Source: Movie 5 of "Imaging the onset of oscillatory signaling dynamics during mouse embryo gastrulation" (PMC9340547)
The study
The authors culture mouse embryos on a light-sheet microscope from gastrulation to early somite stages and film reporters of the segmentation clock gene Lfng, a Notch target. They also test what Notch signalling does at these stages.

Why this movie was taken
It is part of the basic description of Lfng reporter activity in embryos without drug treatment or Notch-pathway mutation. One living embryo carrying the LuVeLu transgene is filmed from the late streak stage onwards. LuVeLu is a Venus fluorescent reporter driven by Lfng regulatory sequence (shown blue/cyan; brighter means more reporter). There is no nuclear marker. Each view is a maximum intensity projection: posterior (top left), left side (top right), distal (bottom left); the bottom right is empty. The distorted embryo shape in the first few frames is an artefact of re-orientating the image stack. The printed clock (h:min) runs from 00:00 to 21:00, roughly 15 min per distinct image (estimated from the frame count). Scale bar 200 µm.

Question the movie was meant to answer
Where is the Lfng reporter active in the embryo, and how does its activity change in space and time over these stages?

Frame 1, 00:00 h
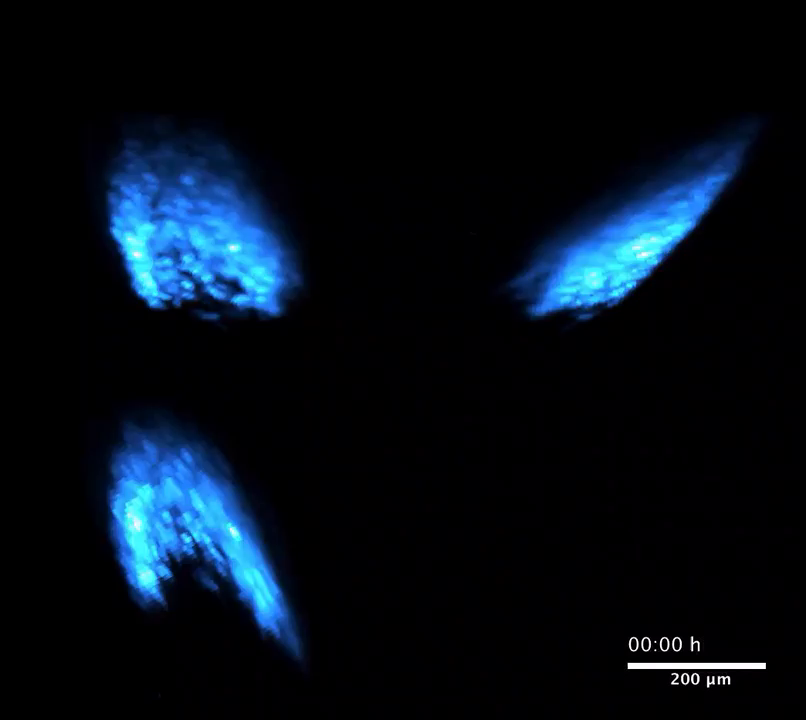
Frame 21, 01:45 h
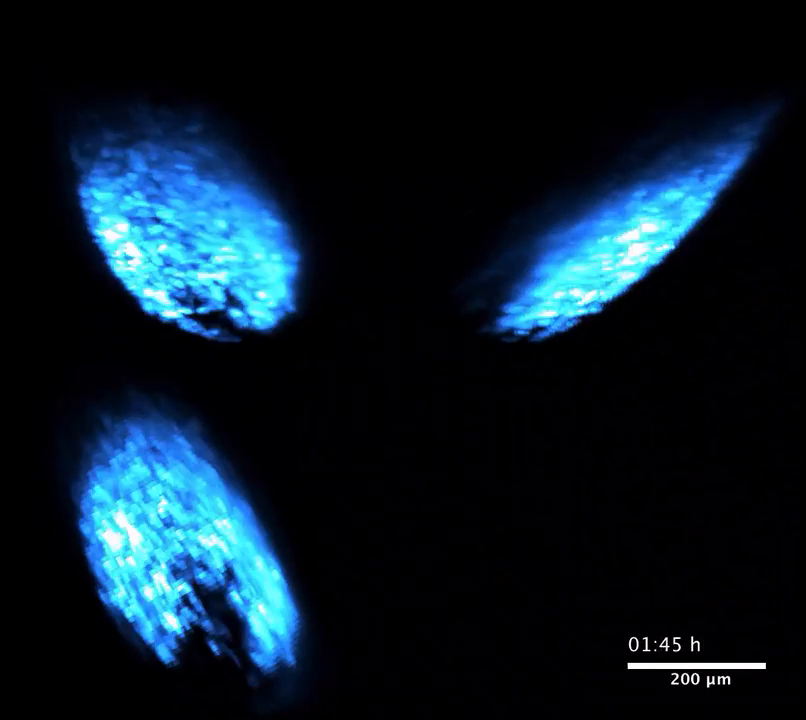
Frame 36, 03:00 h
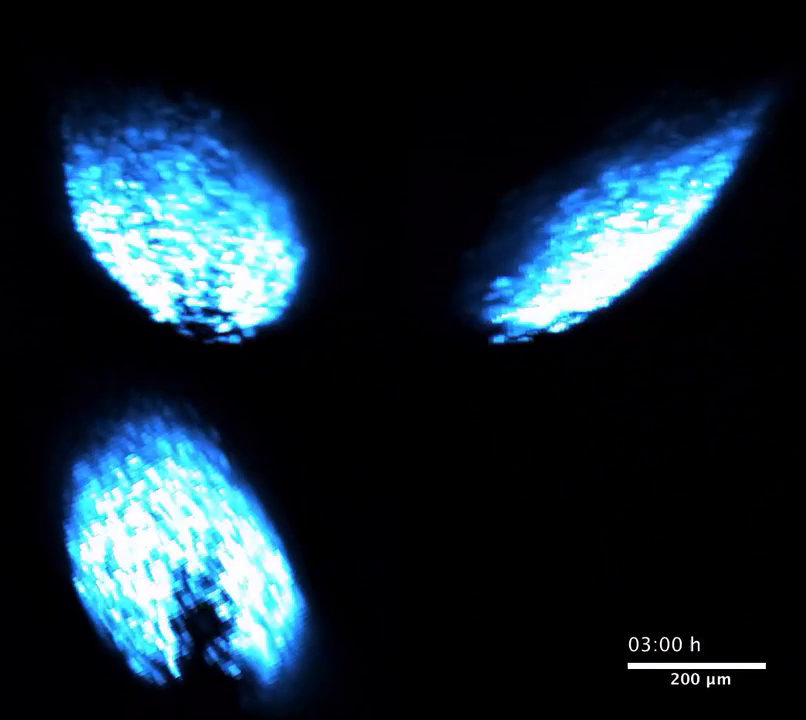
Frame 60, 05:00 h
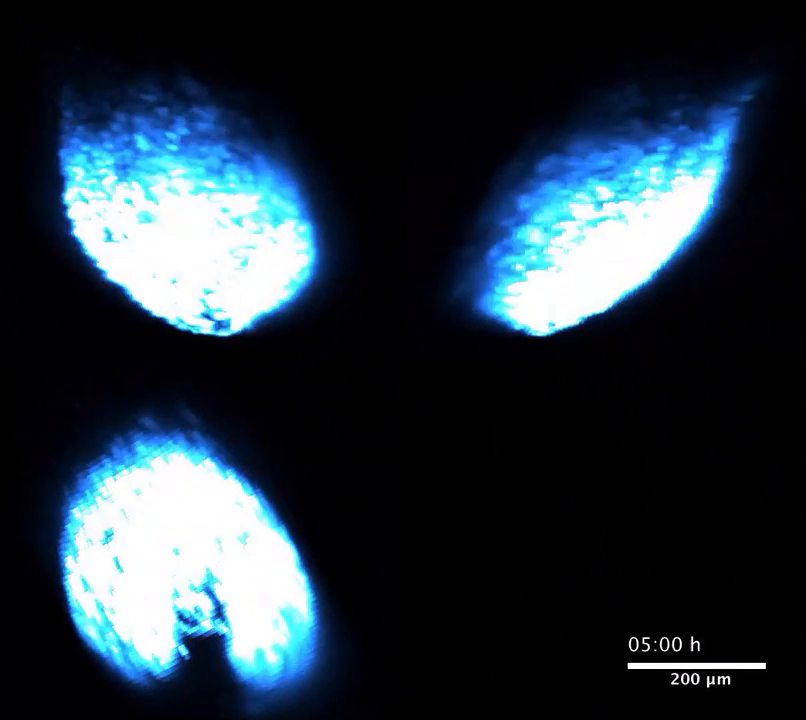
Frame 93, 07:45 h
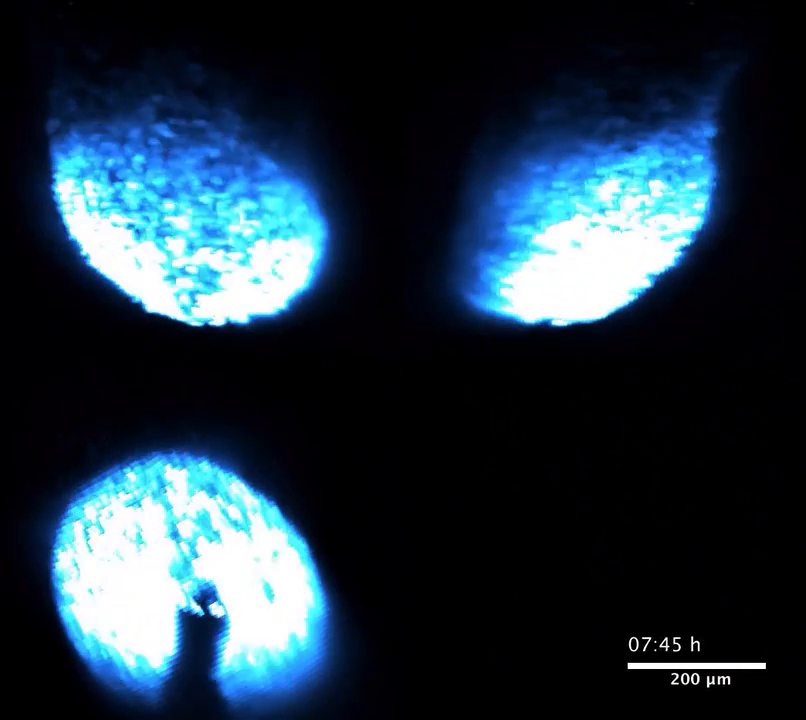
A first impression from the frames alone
One slow, tissue-wide Lfng reporter pulse precedes the rhythmic waves. Seen: LuVeLu rises together in all regions from 00:00 to about 05:00, stays near maximum until about 06:00 and falls to a low near 09:00. Saturation is common from about 03:30 to 08:00. Proximal cells that never saturate also show a single smooth rise and fall. Known: the later mouse clock has a period of about two hours and Notch drives Lfng in it. Inference: a signal several times longer and much stronger than a clock cycle suggests a different input, such as streak identity signals, that later hands over to the clock. It could also be a first clock cycle with an unusually long period.

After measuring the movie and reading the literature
Lfng reporter pulse precedes waves, already reported
Before the segmentation clock starts its regular rhythm in the mouse embryo, its reporter brightens and dims once over several hours across the posterior tissue; this is real, but it is a named and tested main result of the source paper.

Before the segmentation clock begins its regular rhythm, the Lfng reporter goes through one slow swell across the streak and both mesodermal wings. In Movie 5, 17 of 18 regions show it: half-rise at 1.5-3.5 h, peak at 3.5-7 h, and half-fall at 8.0-9.75 h in 16 of the 17. The display clips up to 94% of pixels distally, but proximal bands that barely clip or do not clip at all still pulse, so saturation flattens the top without making the event. The reader's 'low near 09:00' is really about half-fall; most regions bottom out at 11-13 h. Waves then recur about every 2.4 h.

Could ordinary cycles hide inside the swell? Only one of four bands can answer. There a cycle as strong as the later waves would have been found, but one less than a third as strong would not. Single cells cannot be judged.

The full rise and fall recurs in six of eight further embryos; in the other two, filming starts at or near the peak. Four embryos in one experiment peak at different clock times, 4.3 to 8.3 h, though two share an unexplained dip. One Hes7 mutant pulses with no later waves; one Rbpj mutant is brightest near its start and falls.

The strongest caution is oxygen. In Movie 4 the switch to 20% oxygen brightens the reporter as much as the pulse does, and the Methods imply an oxygen rise before the first waves in the Fig. 2F embryo, which Movie 5 illustrates. Yet Movie 4's pulse rises and falls entirely before its switch, and Lfng mRNA peaks at the same stage. Oxygen may change amplitude but does not explain the pulse.

The paper reports all of this. Movie 5's caption names the pulse, Fig. 2F-H plots it, Fig. S4 times it and Figs 3, S5, S6 and S7 test it. It survives DAPT, Rbpj loss and Hes7 loss. A different input from the later clock is therefore the better reading, but which input is untested, and the authors argue against a fixed delay from ingression. A long first cycle is disfavoured, not excluded. The trigger and function stay open, as the authors say. The observation is sound and nothing substantive is new.

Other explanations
1. First clock cycle with an unusually long period (about 15%). For: pulse-to-wave-1 gap 267 min (n=12) against 144 min (n=24) and 147 min (n=30), with no overlap of the plotted points (Fig. S4), a jump more than a gradual drift; the discussion counts 'the pre-clock pulse plus two waves' before segmentation. Against: pulse persists without waves in Hes7-/- (1 embryo here; authors n=6/6 without waves). A first turn-on without repression could still occur in Hes7-/-, so this is not excluded.

2. Notch-driven pulse (under 5%). Against: DAPT and Rbpj-/- results. The reader's 'Notch drives Lfng' premise fails at onset. For a quantitative contribution: the DAPT example peaks lower than control in Fig. 3B, but Rbpj-/- peaks higher, so no consistent effect.

3. Oxygen or Venus-maturation artefact (under 5% as sole cause; may change amplitude). For: the 6 to 20% O2 switch is powerful. In Movie 4 clipped blue pixels jump from 2,146 at 12.0 h to 9,381 at 12.75 h, as large as the pulse. Methods cite Fig. 2F, which Movie 5 illustrates, when saying O2 was raised before the first oscillations; any switch time in Movie 5 is not given. Against: in Movie 4 the pulse rises (1,321 to 10,325 clipped pixels by 7 h) and falls (2,146 at 12 h) before the switch, and the switch effect does not reverse by 16 h; mRNA peaks too.

4. Saturation, display or projection (under 2%). Unclipped bands pulse; raw counts are plotted in Fig. 3B.

5. Re-orientation: affects only early frames and rim boxes.

6. Bleaching: could add to the fall, not to the rise.

7. About 2 h cycles inside the pulse: not seen at later-wave amplitude in the one testable band; weaker or asynchronous single-cell cycles cannot be excluded.

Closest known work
PMC9340547 (opened; the source): the same pulse in the same movie, quantified and tested with Notch and Hes7 perturbations. Nothing substantive is left as new; my additions are only per-region timing, the saturation check and a detection limit for hidden cycles.

PMC4033425 (opened, passages): review stating that hairy1, hairy2 and lfng are dynamically expressed in PSM precursors from gastrulation in chick, citing Jouve 2002. Same: early onset. Differs: species, and no slow pulse in the passages read.

PMC3541138 (opened, passages): Tbx6 and Wnt act on the Hes7 promoter. Only a lead for a mesodermal input; different gene and stage.

PMC3404119 (opened): passages only cite Riedel-Kruse 2007. Jouve 2002 and Riedel-Kruse 2007 were not read directly, only through the source's discussion.

PMC7717904 and PMC11025740: search hits only, not opened.

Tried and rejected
Hidden-cycle sine fit: informative in 1 of 4 bands; its detection limit was measured by injection, and cycles of log amplitude 0.02 would be missed. The free-period fit in the pulse window returned the edge of its range (3.5 h) in 3 of 4 bands, i.e. residual pulse shape, not a cycle. Movie 3: two of four embryos (1st and 4th) dip near 4.5-5.5 h at the same clock time within the pulse; cause not determined, so a shared imaging effect on shape is possible. All four jump at about 24 h, outside the window, cause not determined. Movie 10 (Hes7-/-): a small shoulder near -6 h (top-500 mean 497, 476, 494) in one embryo, about 4%, not pursued. Movie 4: the red nuclear channel bleeds into colour sums, so the blue channel was used; its measures peak at 4.25-7.5 h depending on statistic because blue clips early. Left-right differences in flank traces treated as tilt. Fold changes not linearised because the colour table was not inverted.

